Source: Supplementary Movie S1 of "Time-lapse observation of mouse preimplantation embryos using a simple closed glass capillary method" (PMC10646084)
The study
The authors seal mouse zygotes in medium inside a glass capillary, lay it in oil on a 38 °C thermoplate under a stereomicroscope, and test whether this "GCT method" can be used for time-lapse observation of preimplantation development, compared with a dedicated live-cell imaging machine (CV1000).

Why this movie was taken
It sets the two systems side by side. Left panel, labelled CV1000: embryos in the dedicated machine, scale bar 100 µm. Right panel, labelled GCT method: embryos in a capillary, scale bar 200 µm. The embryos are ICR mouse, made by in vitro fertilization, and filmed from the zygote stage. There is no fluorescent marker in this experiment; both panels are transmitted-light views. In the GCT method a picture was taken every 30 min for up to 4 or 5 days, with the lamp on for only 1 min per shot. No clock is visible in the frames supplied; whether the panels are time-matched, and how this movie differs from Movie S2, is not stated.

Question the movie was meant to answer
How do the embryos change in form and position over the culture period in each system, and how well can individual embryos be followed?

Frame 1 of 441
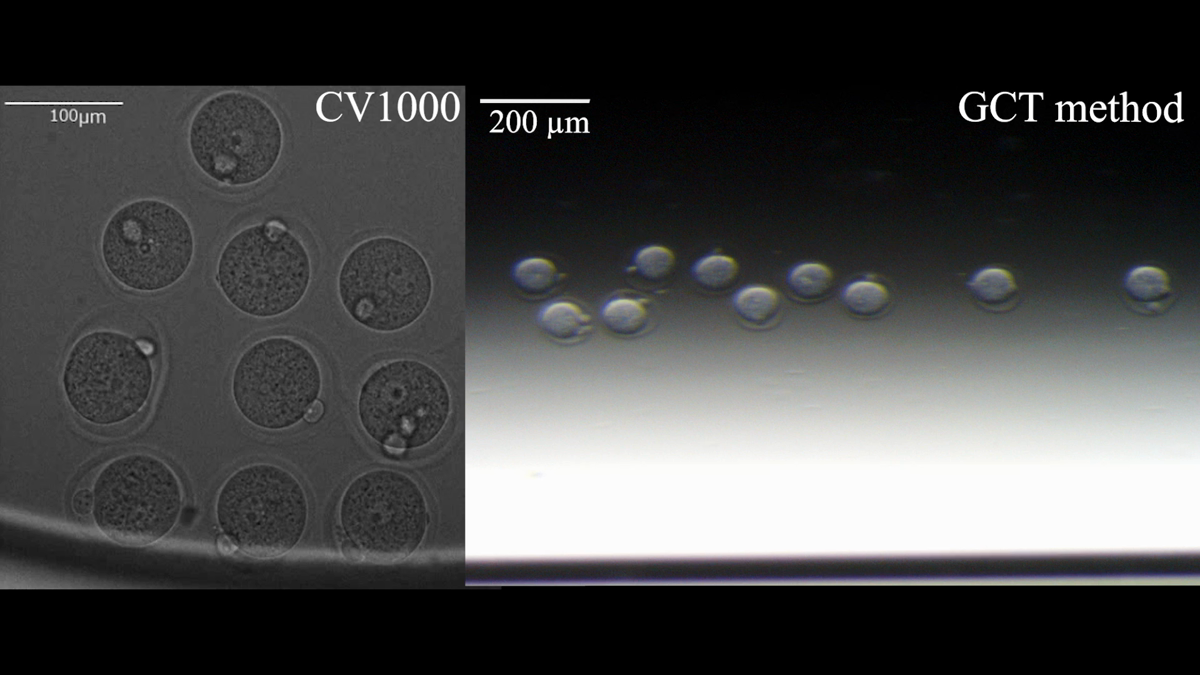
Each embryo is a fertilized mouse egg, a single large cell that is transcriptionally almost silent and runs mainly on proteins and mRNAs stored in the oocyte. Its glycoprotein coat, the zona pellucida, holds the future blastomeres together and keeps neighbouring embryos from sticking. In mouse embryos generally, the maternal and paternal pronuclei replicate their DNA and meet at the first mitosis. Cleavage then divides the cytoplasm without growth, the genome switches on mainly at the two-cell stage, the eight-cell embryo compacts, and an outer epithelium pumps fluid to form a blastocyst by about day four. The movie tests whether embryos sealed in a capillary can be followed through this programme as they can in the CV1000.

All ten embryos in each panel are still undivided. In the CV1000 each cell is about 75–80 µm across, granular, and surrounded by a thin zona. Small bodies in the perivitelline space, or overlying the cell, are most likely polar bodies, consistent with completed meiosis after fertilization. Faint central discs with a dark spot in a few cells are probably pronuclei with nucleolar precursor bodies. The capillary embryos also show zonae and some small side bodies, but their pronuclei cannot be resolved at this magnification.

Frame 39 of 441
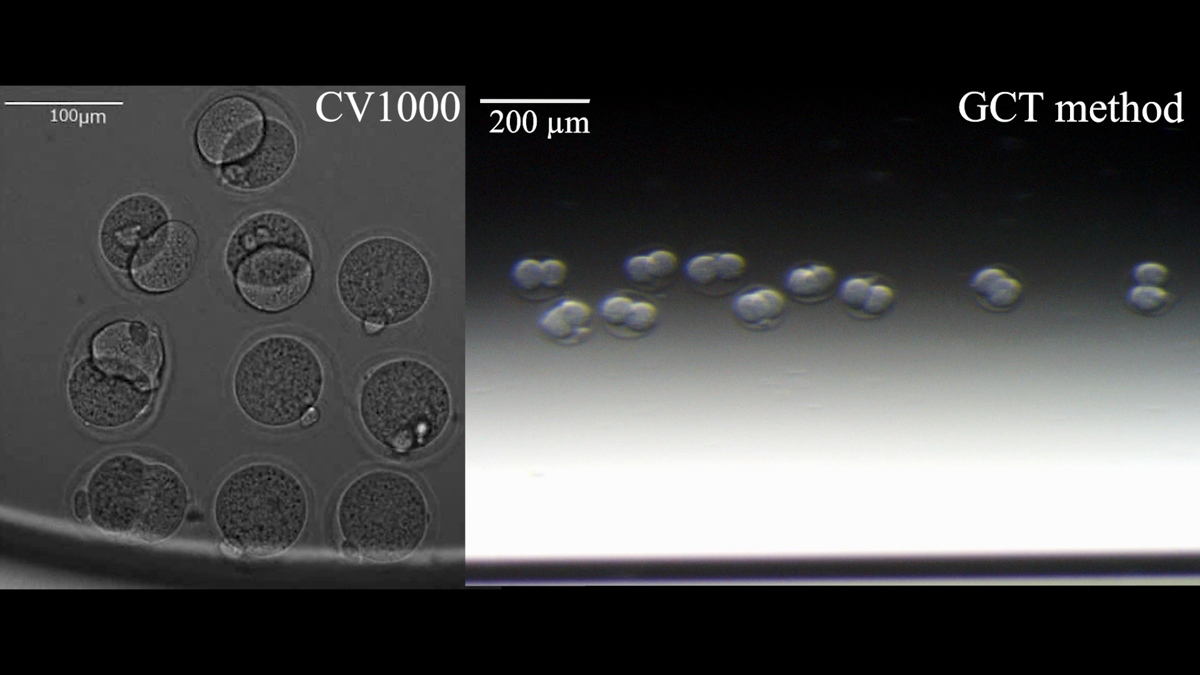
The zygotes are completing their first mitosis and cleaving into two-cell embryos. In the capillary, five of ten divide first and the rest soon follow, so all ten now have two blastomeres. In the CV1000 all ten stayed whole for longer; four are now clearly two-celled, a fifth has a furrow or a fresh division plane, and five remain single cells. Because the panels may not be time-matched, this lag does not show that either system is faster.

In animal cells generally, the anaphase spindle positions an actomyosin ring that pinches the cell in two. Daughters of roughly 58 µm in the CV1000 fit an 80 µm egg halved in volume, as expected for cleavage without growth. Central discs have faded in some undivided CV1000 eggs, probably because pronuclear envelopes have broken down for mitosis, although focus could contribute. The zonae keep sister blastomeres together, and the capillary embryos hold their places, so each can be followed individually.

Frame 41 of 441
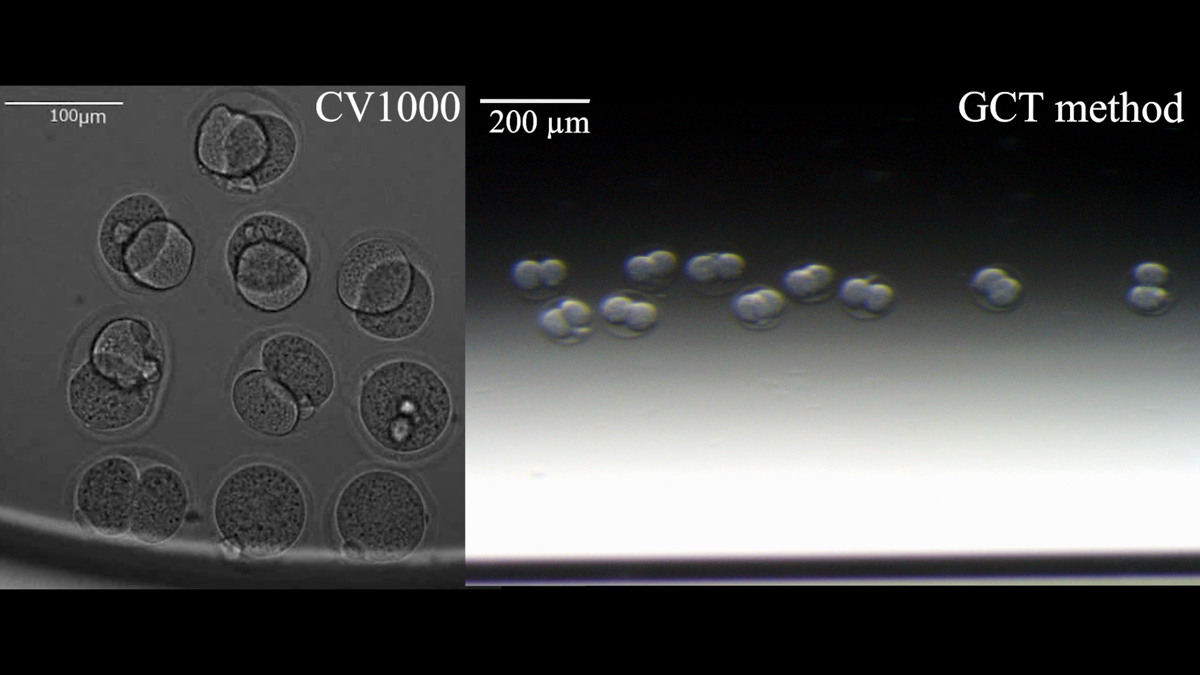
The first cleavage wave is sweeping through the remaining CV1000 zygotes: two whole eggs have each split into two blastomeres, and the embryo caught furrowing now has two distinct cells. Seven of ten are therefore two-celled and three remain single. Because these whole eggs became two-celled between the sampled frames, furrow ingression is brief compared with the long one-cell stage; the staggering probably reflects when each egg was fertilized and entered mitosis.

In one new two-cell embryo, a probable polar body lies at the end of the cleavage plane. In mouse eggs generally, the first plane often passes near the second polar body, although the body can also slip into the groove afterward. Some sister cells have changed shape or overlap, probably as their cortex relaxes and they settle within the zona.

The capillary embryos add no division. One whose blastomeres were still angular now has two rounder cells, consistent with finishing cytokinesis, while the others hold position, as expected early in the two-cell stage.

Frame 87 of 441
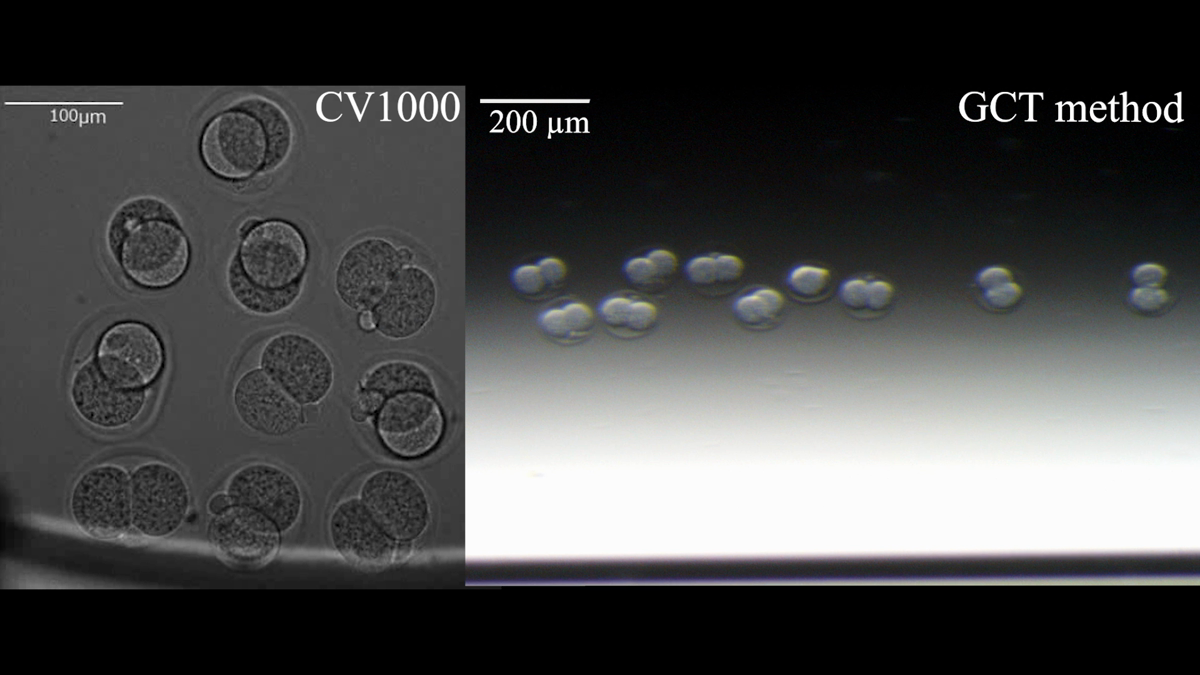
The first cleavage is now complete in both systems, and the embryos have entered the long two-cell interphase. The last three CV1000 zygotes divided early in the interval, and no blastomere in either panel has divided since. In mouse embryos generally, this pause includes DNA replication, a long G2 and the major wave of genome activation as maternal mRNAs are cleared; transmitted light cannot show those events here.

Several CV1000 blastomeres were angular or blistered around division, then became smooth and round and stayed so. Their actomyosin cortex was probably remodelling after cytokinesis. Some sisters now share a straight, flattened contact, consistent with adhesion, whereas others overlap as they roll within the zona; small bodies, probably polar bodies, sit in some grooves.

One capillary embryo now looks almost single-celled, most likely because one sister has rolled behind the other rather than fused with it. The embryos otherwise keep their places and remain individually traceable.

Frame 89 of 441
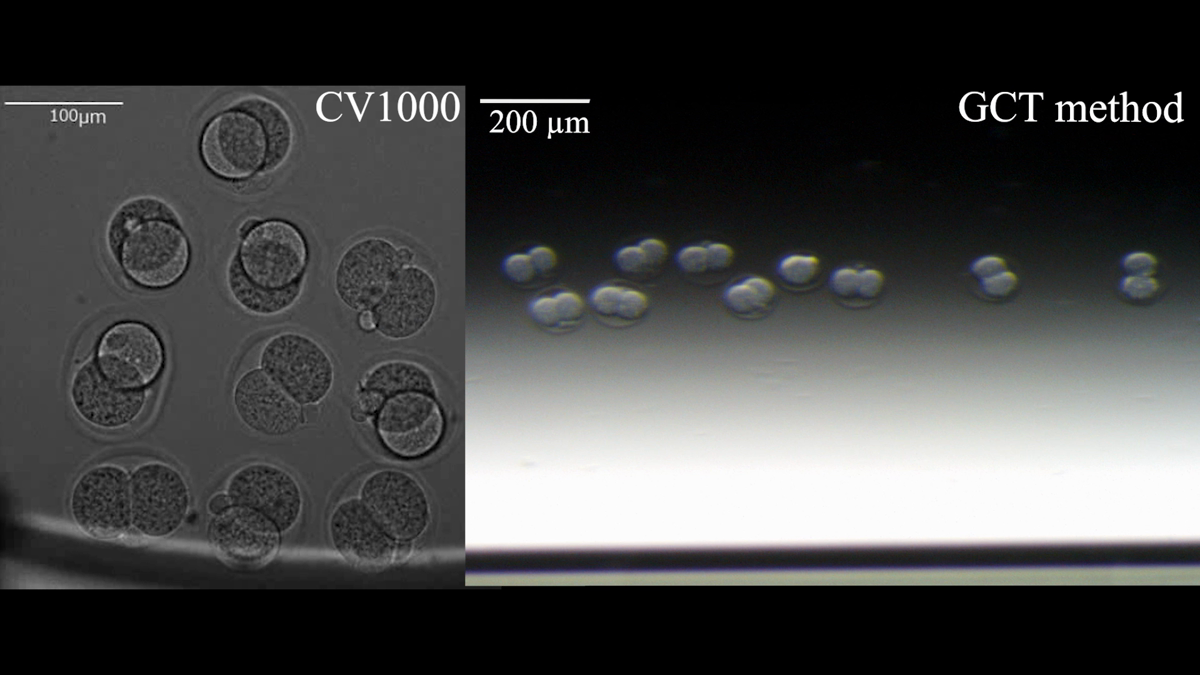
The embryos remain in two-cell interphase, as far as this short step can show. In the capillary, one 30-min picture later, no blastomere divides and the visible sisters keep their contacts. Their stillness fits cells that have finished remodelling after cytokinesis and have not yet rounded for the next mitosis. Any DNA replication or genome activation inside them would leave no mark in transmitted light. The CV1000 panel still shows the same picture as before, so its unchanged outlines say nothing new about those embryos.

Nine of the ten capillary embryos shift together by roughly 25 µm, and debris in the tube shifts with them, so the tube or camera moved rather than the embryos. The isolated embryo lags by about 9 µm along the tube, probably because it slid or rolled a little on the glass. All keep their order, probably because their zonae rest on the glass in medium with little flow, and each can still be matched to itself.

The capillary embryo that looked almost single-celled still does, with a small bulge at one edge. This fits a sister largely hidden behind the other, though a polar body could also make the bulge.

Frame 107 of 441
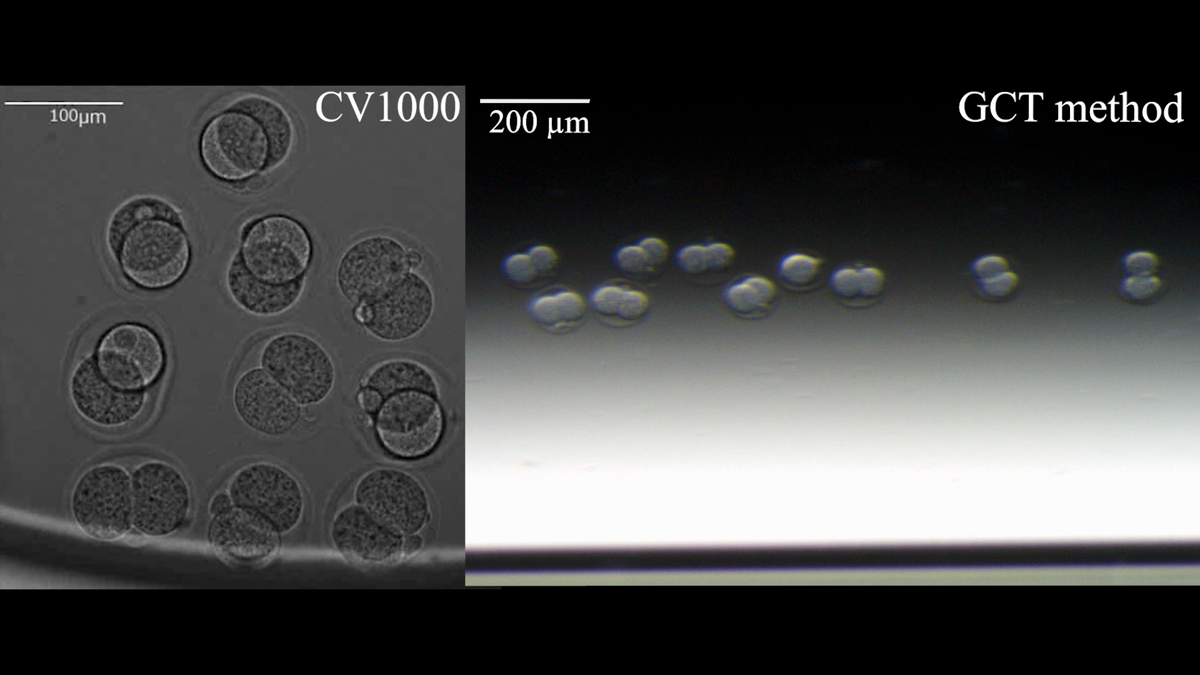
The embryos continue through the two-cell interphase: all ten CV1000 embryos keep two blastomeres, and no capillary embryo shows a new division. None of the clearly visible blastomeres shows a mitotic furrow. This long quiet period fits the extended G2 known in mouse two-cell embryos, although cell-cycle phase cannot be read from transmitted light.

The movement that remains is slow settling inside the zona. In one CV1000 embryo, the upper sister shifts slightly over its partner and a small body at its edge drops from view, probably a polar body rolling behind it. In another, a disc about 15 µm wide drifts inward across the upper blastomere; it could be an overlying polar body or the nucleus, and its size does not settle which. Small bodies beside other grooves also shift or look rounder, while the large blastomeres stay smooth and intact.

The capillary embryos keep their order and spacing, and the apparently single-celled one still hides any second sister.

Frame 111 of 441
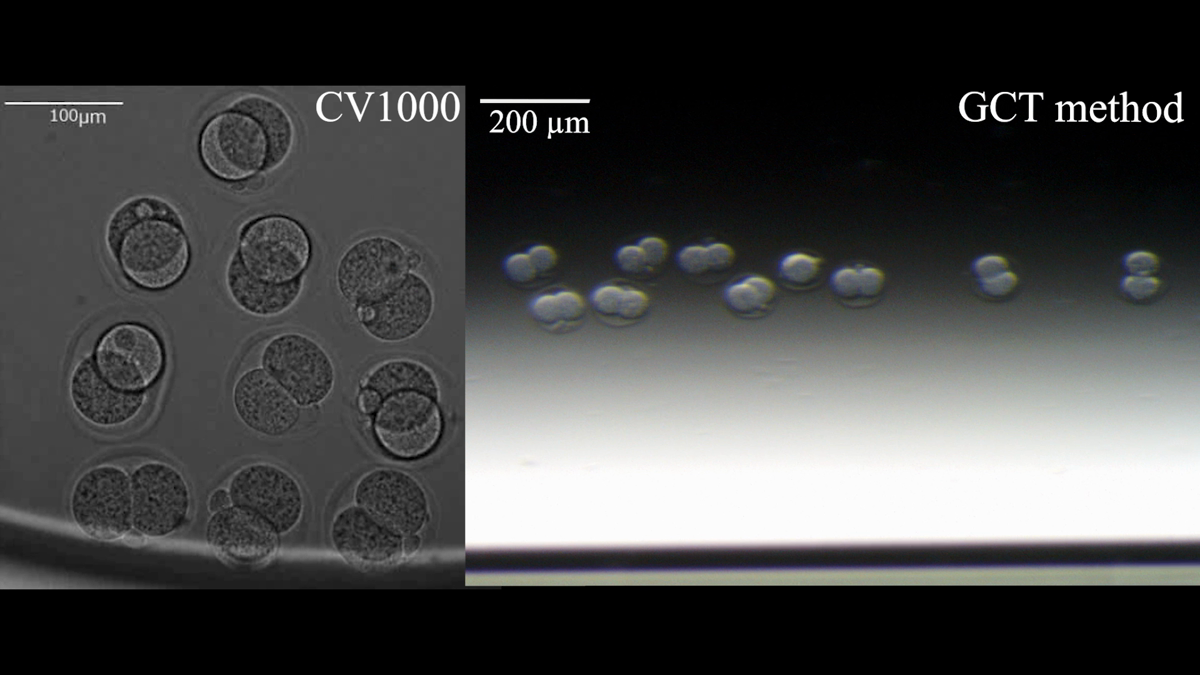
The embryos are still in two-cell interphase. Every CV1000 embryo keeps two smooth blastomeres, and no capillary embryo shows a new furrow or an extra cell. The CV1000 sisters keep almost the same contacts and overlaps, but this is only the very next picture, too short a step to tell whether their slow settling within the zona has stopped. The disc that had drifted across one CV1000 blastomere holds its place, which still does not separate a nucleus from an overlying polar body. At another groove, a small body loses some contrast, probably because it tilted or moved slightly out of focus.

In several capillary embryos, the zona stands clear of the blastomeres along one side, leaving a crescent of perivitelline space. Small material beside the groove in some of these gaps could be polar bodies, but the magnification is too low to confirm it. The embryos keep their order and spacing, so each remains traceable, although the apparently single-celled one still hides any second sister.

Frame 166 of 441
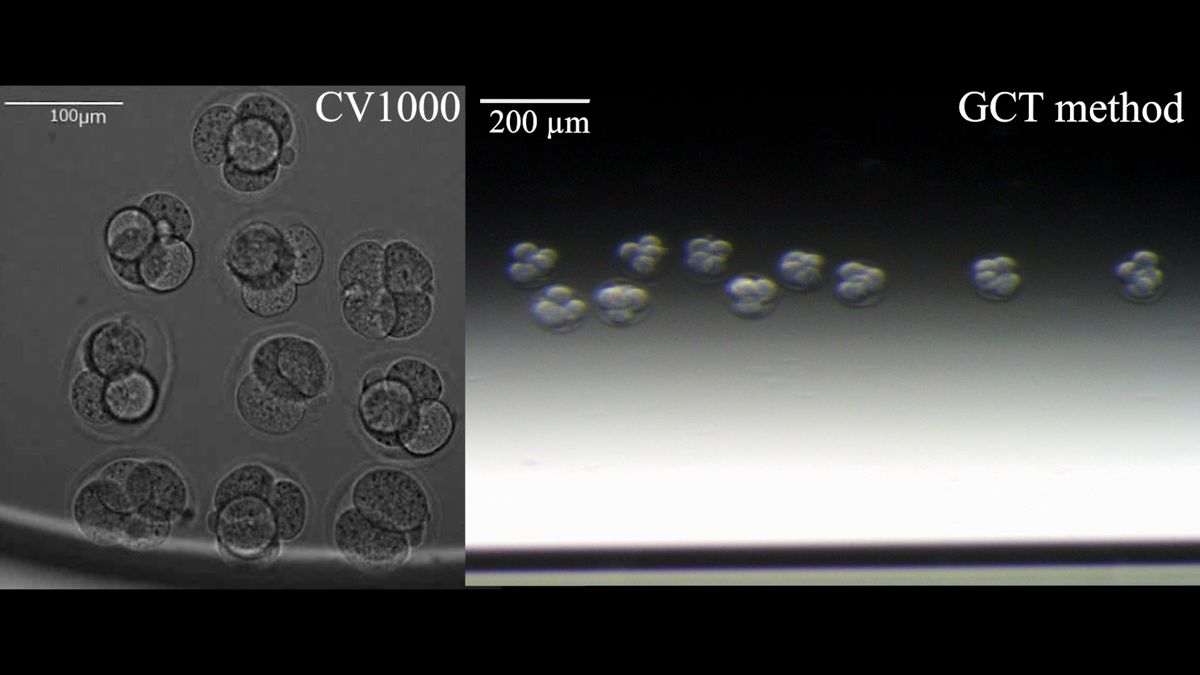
The embryos have left the long two-cell interphase and are going through second cleavage. Capillary embryos divide first, and all ten now have extra blastomeres. The CV1000 embryos follow: eight have clearly divided, one still looks two-celled, and one has reoriented with cells overlapping too closely to count. The capillary's lead resembles that in the first cleavage, but unknown time-matching still prevents a rate comparison.

Sisters do not always divide together. The capillary embryo at the far end passed through a three-cell state, as did at least one CV1000 embryo. Such asynchrony is normal in mouse embryos because each blastomere enters mitosis independently. New CV1000 cells are roughly 45 µm across, fitting another volume halving without growth.

Several embryos show cells stacked over one another, consistent with tetrahedral packing, in which second-cleavage planes differ and cells settle inside the zona. The apparently single-celled capillary embryo has also become multicellular, supporting a hidden sister rather than arrest or fusion.

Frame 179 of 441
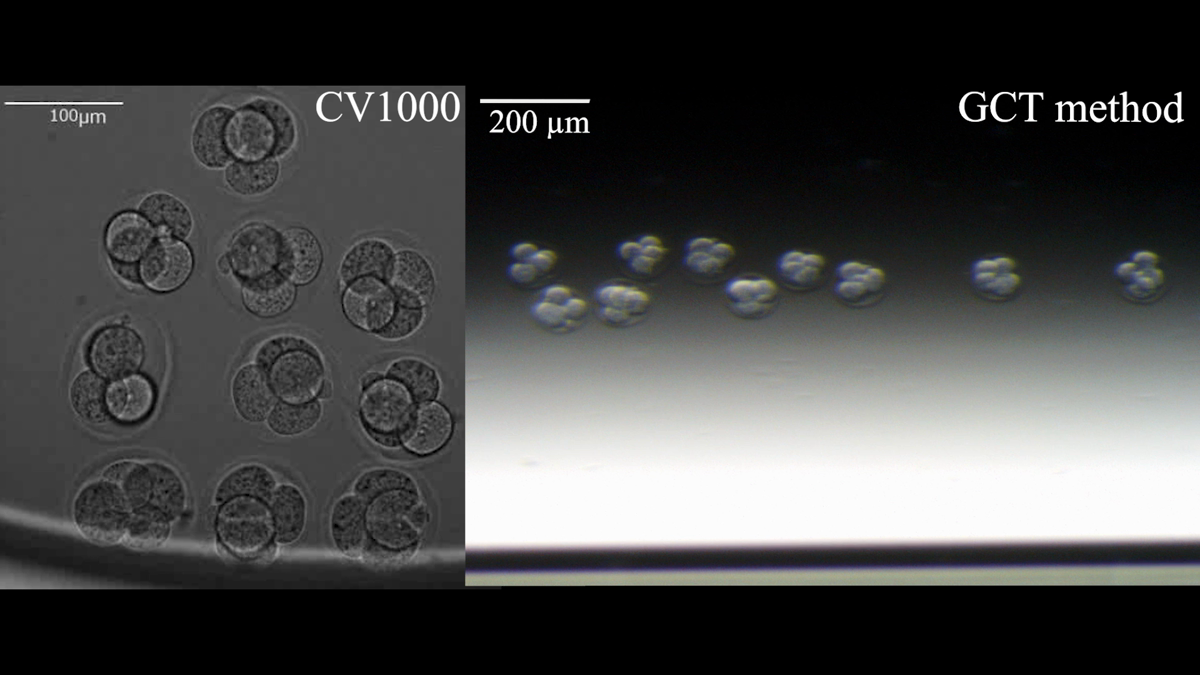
The last CV1000 embryos finish second cleavage, and new four-cell embryos settle into compact, overlapping arrangements. The embryo I could not count earlier had probably already reached three cells: two overlapping blastomeres beside one whole sister. That sister now elongates, furrows and splits, giving four cells. The remaining two-celled embryo stays whole a little longer, then both sisters divide within a short interval; at least three cells are distinct, with a fourth probably partly hidden.

The four-cell embryo that lay flat as a cross rearranges so that one rounded blastomere overlies its neighbours. Its cells probably regained cortical tension and adhesion after cytokinesis, while the zona confined them, favouring near-tetrahedral packing. No further division is needed for this shift.

The capillary embryos add no clear division; the one at the far end slightly repacks its cells. Boundaries between blastomeres remain distinct in both systems, so there is no sign of compaction, as expected before the eight-cell stage.

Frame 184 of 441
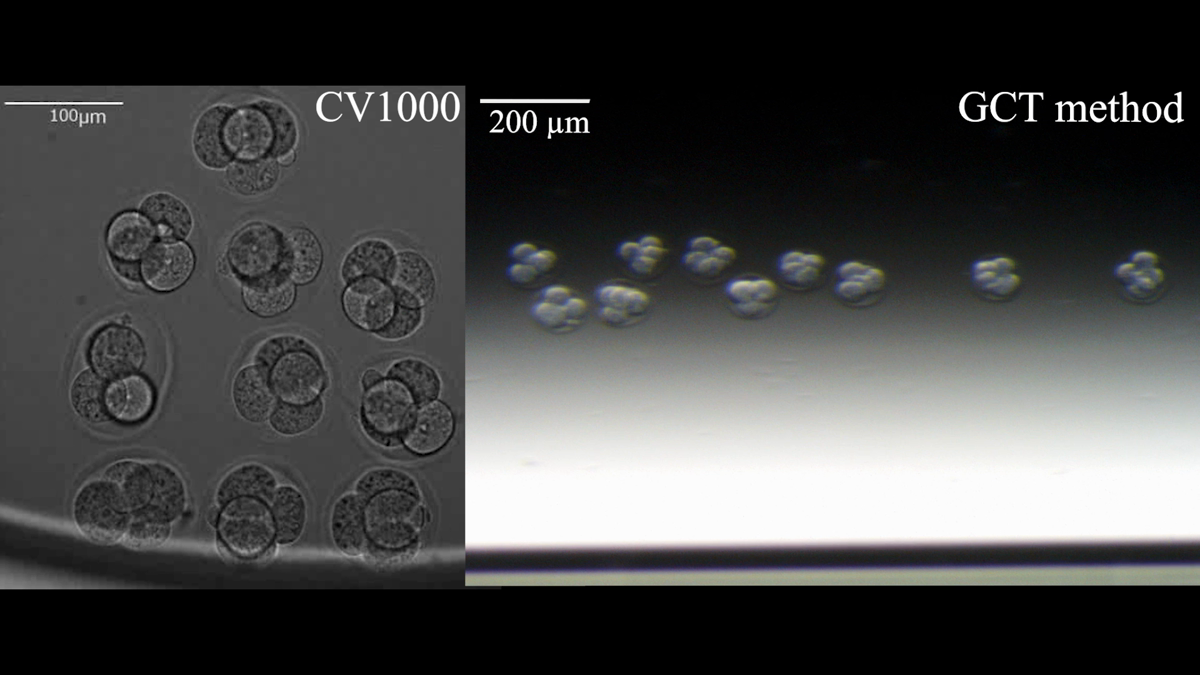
The embryos have now settled into four-cell interphase. No blastomere divides in either system, and sisters keep nearly the same contacts and overlaps. In mouse embryos generally, this interphase lasts several hours and is shorter than the two-cell pause. The cells replicate their DNA and prepare for third cleavage, none of which transmitted light can show.

The remaining changes are small. In the CV1000 embryo whose last cells divided most recently, the overlying blastomere loses its angular edge and becomes rounder, probably as its actomyosin cortex evens out after cytokinesis. Small bodies come into view beside blastomeres in two other embryos. They are most likely polar bodies shifting within the perivitelline space, although a cell fragment or focus change is possible.

Deep clefts still separate blastomeres, so adhesion has not yet begun to flatten them together. The capillary embryos keep their packing, order and spacing, and each remains traceable.

